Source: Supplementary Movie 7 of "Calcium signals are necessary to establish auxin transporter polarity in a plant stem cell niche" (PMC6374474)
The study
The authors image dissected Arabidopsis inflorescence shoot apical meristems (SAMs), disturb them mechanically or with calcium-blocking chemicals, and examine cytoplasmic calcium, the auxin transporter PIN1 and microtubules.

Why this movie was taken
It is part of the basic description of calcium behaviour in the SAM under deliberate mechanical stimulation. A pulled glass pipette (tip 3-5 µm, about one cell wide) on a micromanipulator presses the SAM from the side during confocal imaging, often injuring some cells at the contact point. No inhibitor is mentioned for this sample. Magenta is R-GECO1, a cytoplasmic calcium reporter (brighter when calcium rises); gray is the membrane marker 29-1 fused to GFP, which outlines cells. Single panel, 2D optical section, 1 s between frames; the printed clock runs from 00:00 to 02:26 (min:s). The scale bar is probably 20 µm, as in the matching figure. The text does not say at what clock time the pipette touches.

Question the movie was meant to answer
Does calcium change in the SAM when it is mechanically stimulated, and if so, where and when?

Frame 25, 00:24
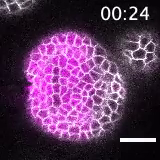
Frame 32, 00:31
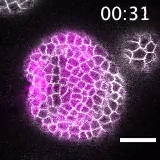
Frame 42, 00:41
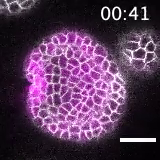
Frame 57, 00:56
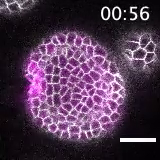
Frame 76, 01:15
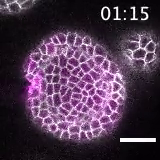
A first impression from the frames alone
Calcium recovery starts as a stripe one cell file wide inside the raised zone, and the stripe never fires again. The frames show these cells with strong R-GECO1 signal until about 00:21. They then lose most of it by 00:24-00:31 while neighbours on both sides stay raised. The cells nearer the contact were recruited earlier but recover later, so recovery does not follow recruitment order. The stripe stays lowest for two minutes beside a bright core. Plant cells can shorten calcium pulses by pumps and channel inactivation, but this does not explain one whole file. Inference: the stripe marks a critical distance where stimulus is strong enough to activate clearance but too weak to sustain entry, or a cell layer with different pumps, channels or coupling. My notes record a similar low band or ring in companion movies, which favours distance over cell identity. The background does not predict this stripe.

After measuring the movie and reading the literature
Calcium clears first in a ring around wounds
After a poke, calcium in the plant shoot tip falls first in a band of cells roughly 15-20 µm from the contact and later in cells both nearer and farther; the source paper already reports this as a "dark crescent" in 34 prodding experiments.

When a pipette presses an Arabidopsis shoot meristem, calcium rises in a wave from the contact. The first reader saw that recovery does not retrace the wave: a file of cells inside the bright zone darkens first. That is real. All 4 stripe cells reach half-fall at 24-25 s, and all 12 comparison cells, in the files on either side and at the contact, are later. Across the meristem, 10 of 11 cells within 13 µm of the contact and 45 of 45 at 21-36 µm recover after every stripe cell. The stripe began at the same baseline as outer files, peaked high and stayed in focus, so low reporter, focus shift and display clipping do not explain it.

The stripe is less special than described. It is the base of a V in recovery time against distance. It does not stay lowest; by 90 s the lowest band lies nearer the wound. It does not re-fire, but neither does any other plotted file.

Distance from the contact predicts recovery far better than depth from the surface (R2 0.70 against 0.08, 66 cells), and the epidermis alone shows the V. Distance beats simple x position only modestly, and the fitted base moves with the assumed contact point. Two of five companion movies repeat the pattern: 8 of 8 sectors around a laser wound, at 20-27 µm, and 5 of 5 after pipette withdrawal, at 17-21 µm. These distances differ, so no universal distance is claimed. The other three do not test it.

The simplest account combines a travelling pulse with a slow, shrinking rise at the contact; the dark crescent opens where they part. One measurement counts against it alone: the pulse is shorter at the base (26 s, 8 cells) than outside (34 s, 35 cells), so some extra shut-off there is possible. Cause is untested; no mutant, second push or graded strength is available.

The source paper already reports the finding: a "dark crescent" at 23 ± 3 s lasting 16 ± 5 s, with the closest cells recovering last (n = 34). It is shown in Fig. 3e from this specimen and in Supplementary Fig. 11c, and tabulated for prodding and withdrawal. Supplementary Fig. 7 plots only whole-meristem values and front speed. What I add is the per-cell V and the distance test. Papers on radial wound waves and longer elevation close to wounds describe the two ingredients. I rate its novelty low.

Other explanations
1. Extra clearance or entry shut-off at an intermediate distance (the first reader's idea), about 20%. For: shorter pulse (26 v 34 s) and steepest fall at the base. Against: no fixed distance across movies (fitted base 12-17 µm in Movie 7, bootstrap; 17-21 in Movie 9; 20-27 in Movie 8), though stimulus size also differs; the change is smooth on both sides.
2. A special cell layer or file, about 5%. For: the stripe looks straight in Movie 7, and x position fits moderately (R2 0.44). Against: depth fails (R2 0.08), the epidermis shows the V, and a central wound gives a ring in 8 of 8 sectors.
3. Reporter, focus or display artefact, about 3%. Against: equal baseline, high peak, stable membrane image, two sensors, low-threshold test.
4. One diffusing wound chemical with a fixed threshold and no adaptation, about 2%. It should end first at the outer limit, so it cannot give outward recovery (inference; not simulated).
Sensor saturation may exaggerate the lasting core but does not explain the outer limb.

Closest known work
PMC6374474 (source, opened): same specimen, same crescent, same timing, n = 34 and 21. Left as new: per-cell recovery times, the distance against depth test, and the later inward shift of the lowest band.
PMC9586480 (opened at keyword passages): wounding or touch gives a radial calcium wave with a traveling peak that slows, linked to amino acids and GLR3.3. Same kind of travelling pulse; other tissue; no ring of early recovery in the passages read.
PMC12187931 (opened at keyword passages): says wound calcium is highest and longest-lasting closest to the wound. Same persistent core; no intermediate ring in the passages read.
PMC4980486 (abstract opening only): calcium waves in stressed fly wing discs; general parallel.

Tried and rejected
Focus, drift, clipping and low reporter as causes. Depth from the edge as predictor (R2 0.08). A fixed distance for all movies: rejected, since fitted bases differ and in Movie 7 shift from 17 to 10 µm with the assumed contact point. "Stripe stays lowest": rejected. A lasting halo at 3 h in Movies 11-12: Movie 11 has a dim ring about 3-10 µm from the wound in the global rises, but part of the dip stays when quiet, and Movie 12 has no clear ring in radial means, so dead cells or lost reporter could explain it. A fully constant pulse width: not upheld (26 v 34 s). Half-fall values for far-side cells in a check were set aside because their signal stays above half.

